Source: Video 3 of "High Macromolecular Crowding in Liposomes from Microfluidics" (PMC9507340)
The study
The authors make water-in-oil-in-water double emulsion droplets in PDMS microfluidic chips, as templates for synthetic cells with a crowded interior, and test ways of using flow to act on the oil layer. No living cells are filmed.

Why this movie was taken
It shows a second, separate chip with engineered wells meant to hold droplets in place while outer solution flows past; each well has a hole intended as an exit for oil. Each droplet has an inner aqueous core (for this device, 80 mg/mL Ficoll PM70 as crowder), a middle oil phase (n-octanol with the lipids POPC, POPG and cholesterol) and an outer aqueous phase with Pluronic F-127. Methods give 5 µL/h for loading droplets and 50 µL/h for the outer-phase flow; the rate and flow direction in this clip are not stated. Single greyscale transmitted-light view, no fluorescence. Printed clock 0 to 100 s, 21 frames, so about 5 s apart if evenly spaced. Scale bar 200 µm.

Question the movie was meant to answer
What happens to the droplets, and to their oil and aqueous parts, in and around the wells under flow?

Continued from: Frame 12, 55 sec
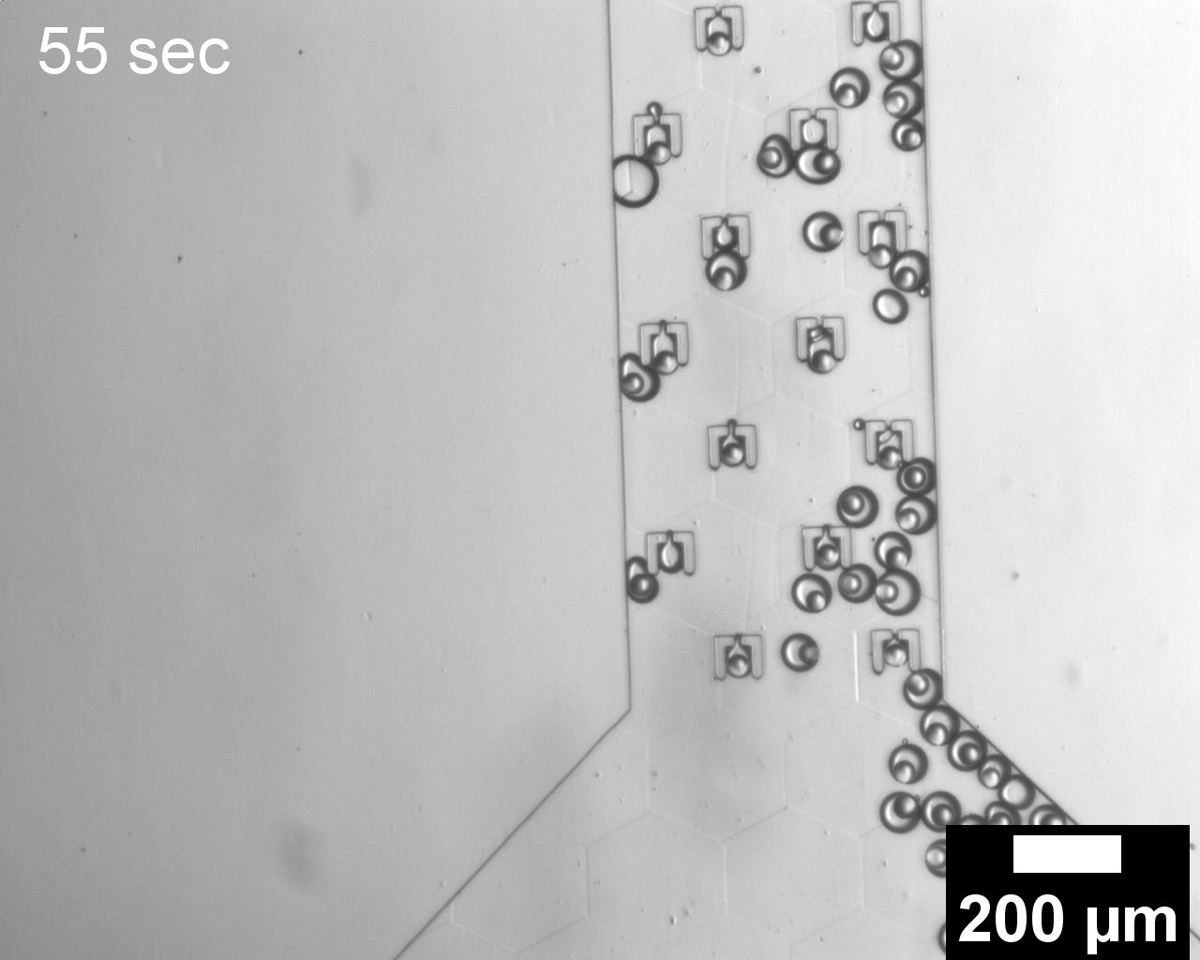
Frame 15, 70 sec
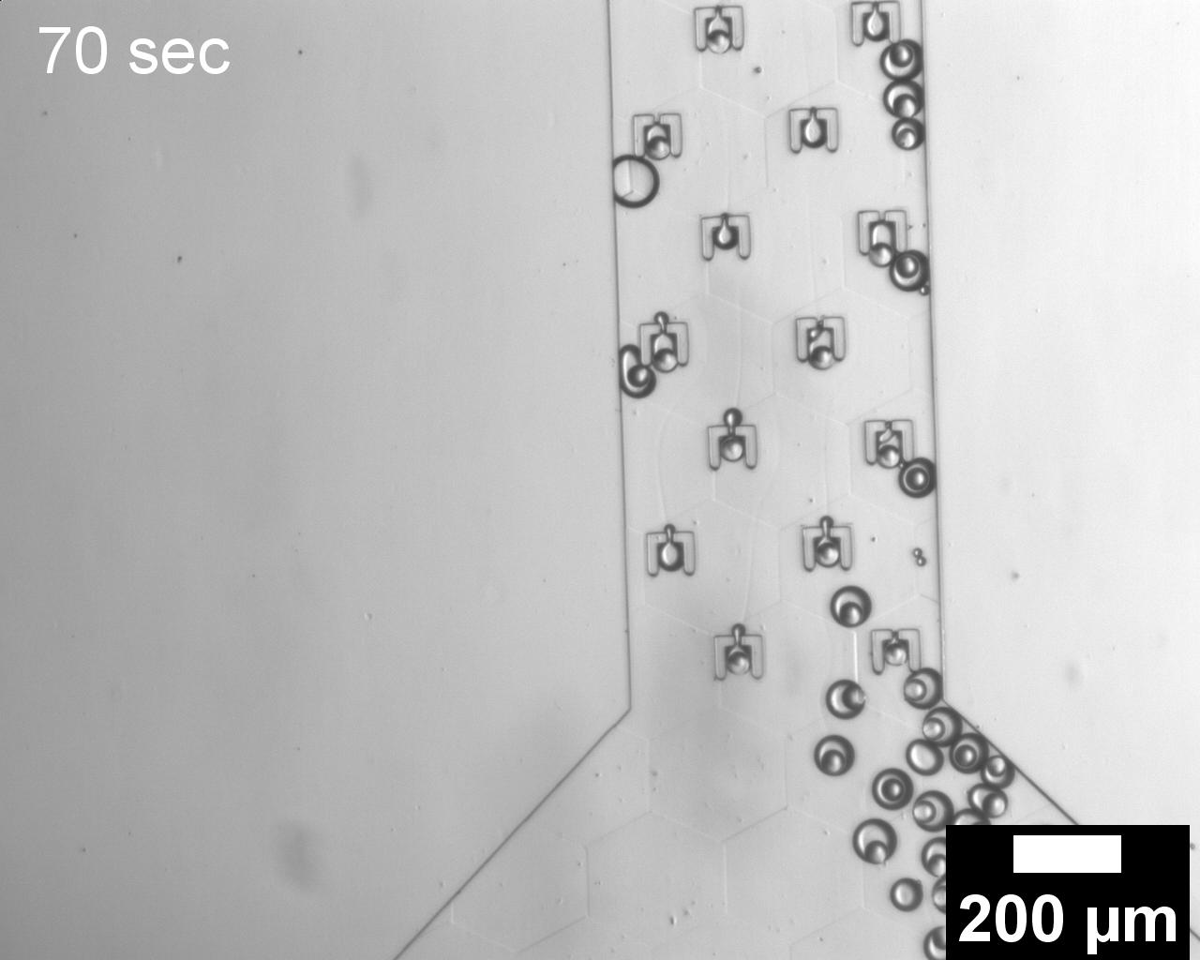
The outer flow now appears to detach extruded liquid from a captive while its core stays behind. By 60 s the bead at the well beside the coreless wall droplet has left its hole, and a similar free bead lies a short way downstream by the wall; it is gone by 65 s. This is the movie's first good evidence of pinch-off, although the moment of rupture was not recorded. The captive keeps its rounded, core-like part at the mouth and its leading face springs back to a blunt shape inside the well, as an interface should when the thread breaks. Drag and capillary necking probably sever it; in another liposome system, oil pockets also needed drag to detach (PMC13014223).

Extrusion also spreads: at least five other captives carry necked beads or bulging tips by 70 s, and the mid-channel bead enlarges steadily. Two captives with slanted internal boundaries have no bead yet. In one, the boundary lies where a small droplet was trapped ahead of a larger one, so that extra droplet may block the oil's path. Two captives without such a boundary also lack beads, so blockage is not the only cause of delay.

Meanwhile, several droplets stalled at occupied wells leave between frames and a fresh batch arrives, still mostly with cores. The paired beads in the channel at 70 s are probably satellites, since a similar pair was in the chamber at 65 s.

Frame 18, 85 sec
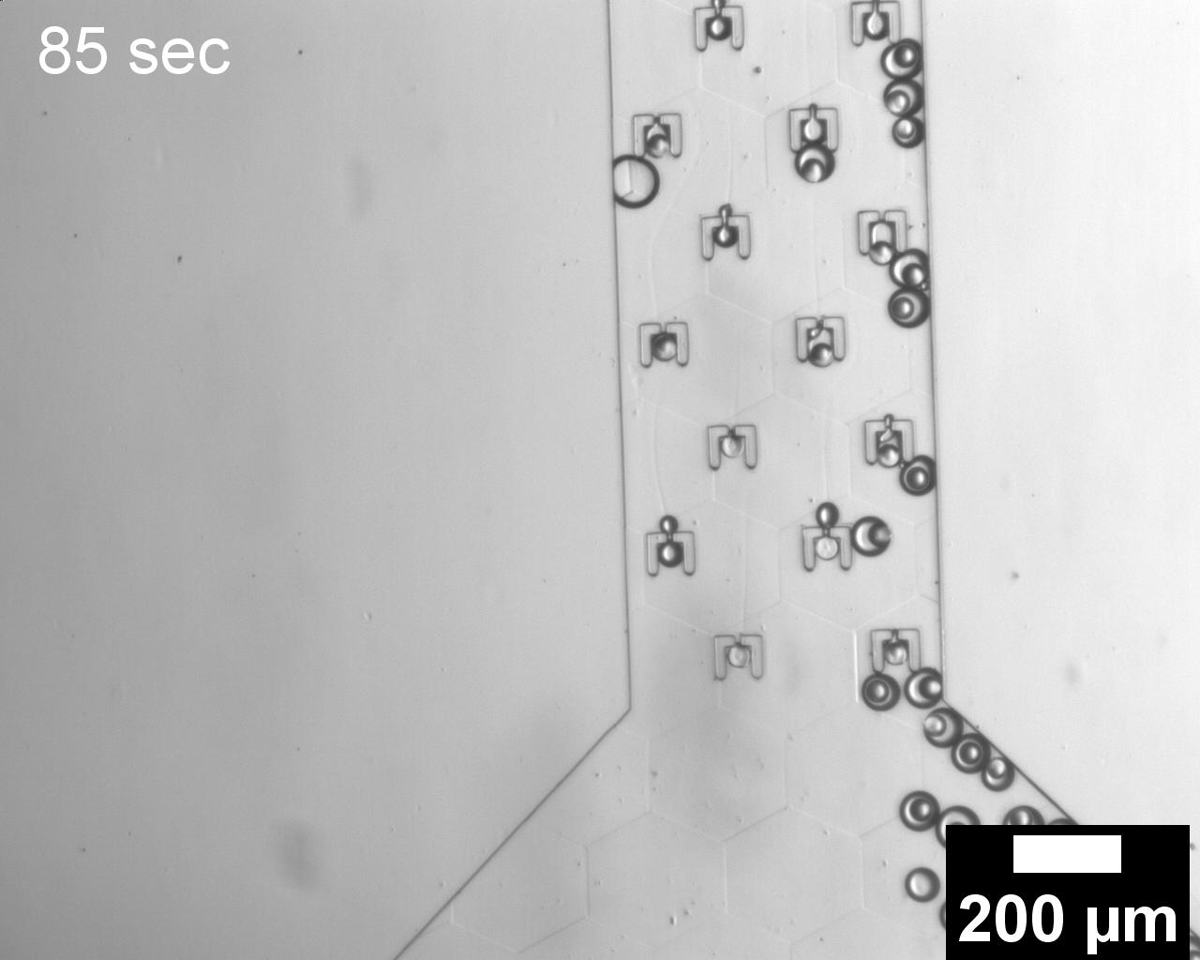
The wells now strip oil from several droplets, mostly while holding their cores. At the mid-channel captive, the bead swells by 75 s as the body turns pale, then is gone by 80 s, leaving a thin-edged sphere. The captive nearest the junction mid-channel repeats this, swelling by 80 s and losing its bead by 85 s; a third has turned pale by 80 s with its large bead still attached at 85 s. Loss of the strongly refracting material from the body as the bead grows supports reading the bead as octanol and the remaining sphere as the Ficoll core. The final swelling is fast, probably because capillary back-pressure falls once the bead outgrows the narrow hole.

The captive furthest downstream mid-channel does the opposite: between 75 and 80 s its rounded core-like part vanishes, while a dark, oil-like drop stays in the well, still feeding its neck. Its core probably burst or escaped before its oil left.

Whether each stripped core keeps only a lipid bilayer or a thin oil film cannot be resolved. Release is also uneven: the captive beside the side wall loses its bead by 85 s but stays dark-rimmed, so it probably retains oil. A droplet squeezed ever longer between that well and the wall has also gone. One captive with a slanted boundary now extrudes a small tip, so that arrangement can delay extrusion without preventing it.

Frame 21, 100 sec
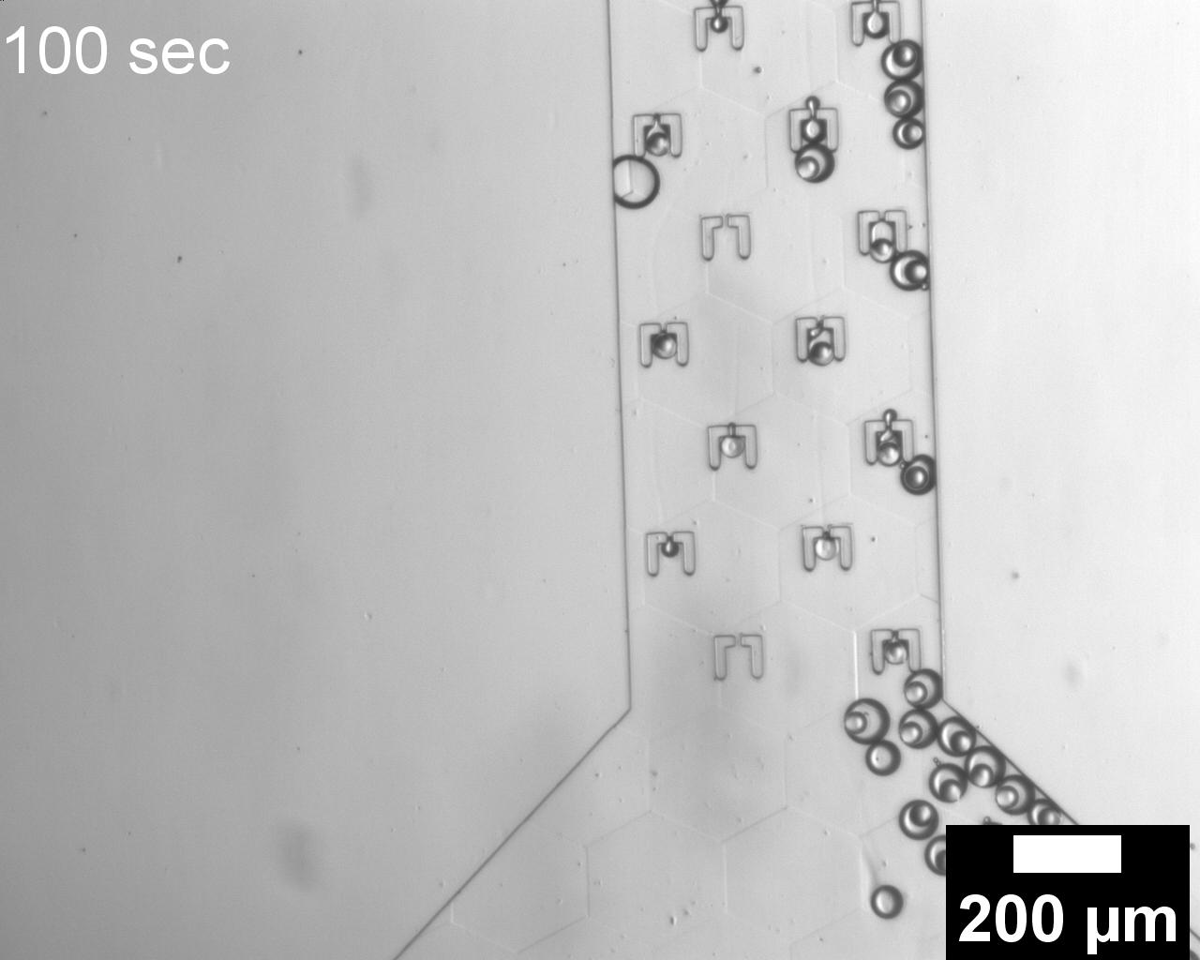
Oil-stripping is now separating captives by what they contain, and a stripped core is not always kept. The third pale captive, in the second row from the junction, loses its bead by 90 s and keeps a thin-edged sphere to 100 s, repeating the pattern of oil leaving and the aqueous core staying. The mid-channel captive stripped first also persists, though fresh dark necks at both holes suggest residual oil.

By contrast, the pale core nearest the junction is gone by 90 s: it may have burst or slipped out, perhaps because losing oil left it fragile or more deformable.

Other captives behave as if mostly oil. One swells a bead by 90 s, then keeps only a small dark remnant. Another empties its well by 95 s, with a small bead close to the hole and a larger drop, trailed by a tiny satellite, about 200 µm downstream, consistent with the whole body passing through and breaking up. The captive that had lost its core shrinks to a small dark drop by 100 s. Captives without a visible core therefore drain almost completely, whereas a remaining core can stop at the hole.

Extrusion can also restart: the captive that pinched off first has refilled its hole by 100 s. Several others remain only partly extruded, while free droplets, including some stalled at the wall for tens of seconds, still keep core and oil together.

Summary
Each droplet is a model compartment: a Ficoll-crowded aqueous core inside octanol with lipids, with both interfaces probably stabilised by lipid and Pluronic. The outer flow first moved whole droplets. They shuffled for about 10 s, surged into the channel by 15–25 s and were mostly cleared by 40 s, generally with cores and oil together. Wells caught passing droplets and reshaped them within 5 s, and captives resisted the fast stream.

Once flow started, many captives began creeping into their exit holes. Leading faces were pointed by about 25 s, the first had filled its hole by 40 s, and the first tip stood outside by 45 s. Necked beads grew by 50–55 s, a first bead detached by 60 s, and at least five other captives were extruding by 70 s. The material was probably oil, pushed by flow against capillary resistance. Three captives turned into pale, thin-edged spheres at 75–80 s, each losing its bead within the next 5–10 s. At 100 s two of these spheres remained, two wells were empty, two held only small dark drops, and several captives still had much of their oil.

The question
The movie answers this partly. Free droplets pass mostly whole, and some stalled at the wall keep their oil to the end, so separation here depends on being pressed into a hole. Elsewhere octanol pockets bud off free droplets within minutes (PMC4735860), longer than this clip. Necked beads at 55 and 70 s show extrusion, and bead loss leaving pale spheres at 80–90 s is the best evidence that wells can strip oil and keep the core. The outcome varies: two stripped cores remained at 100 s, a third was lost by 90 s, one captive lost its core before its oil, coreless ones drained through the hole, and others barely changed.

Greyscale contrast cannot prove which phase is which, and 5 s sampling missed the pinch-off itself. The movie also cannot show whether a bilayer or a thin oil film surrounds a retained core, or how long it survives.

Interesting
1. Extrusion starts slowly and then speeds up. The leading face took roughly 25 s to cross a hole about 15–20 µm long, whereas the last oil left a body within 5–10 s. Falling capillary pressure as the bead widens would explain this; greater drag on a larger bead would too. I am confident of the acceleration, not the cause. Pressure recording, faster imaging and holes of different width would test it.

2. Cores had different fates. One pale core vanished by 90 s while two persisted, and another captive lost its core between 75 and 80 s with its oil still in the well. Losing oil may leave a core fragile or deformable enough to slip through, but the second case shows that a core can be lost first. I am confident of the difference, not the mechanism. Fluorescent dextran in the core, labelled lipid and high-speed imaging would separate bursting from escape.

3. Captives with slanted internal boundaries extruded late; one had a clear bead by 100 s and another none. In the second, the boundary formed where a small droplet already in the well was pressed ahead of a larger arrival, so the extra droplet may keep oil from the hole. Two captives without such a boundary were also slow, so size or local flow may matter as much. Confidence is low. Dyeing each phase and loading wells with one or two droplets of known size would test it.

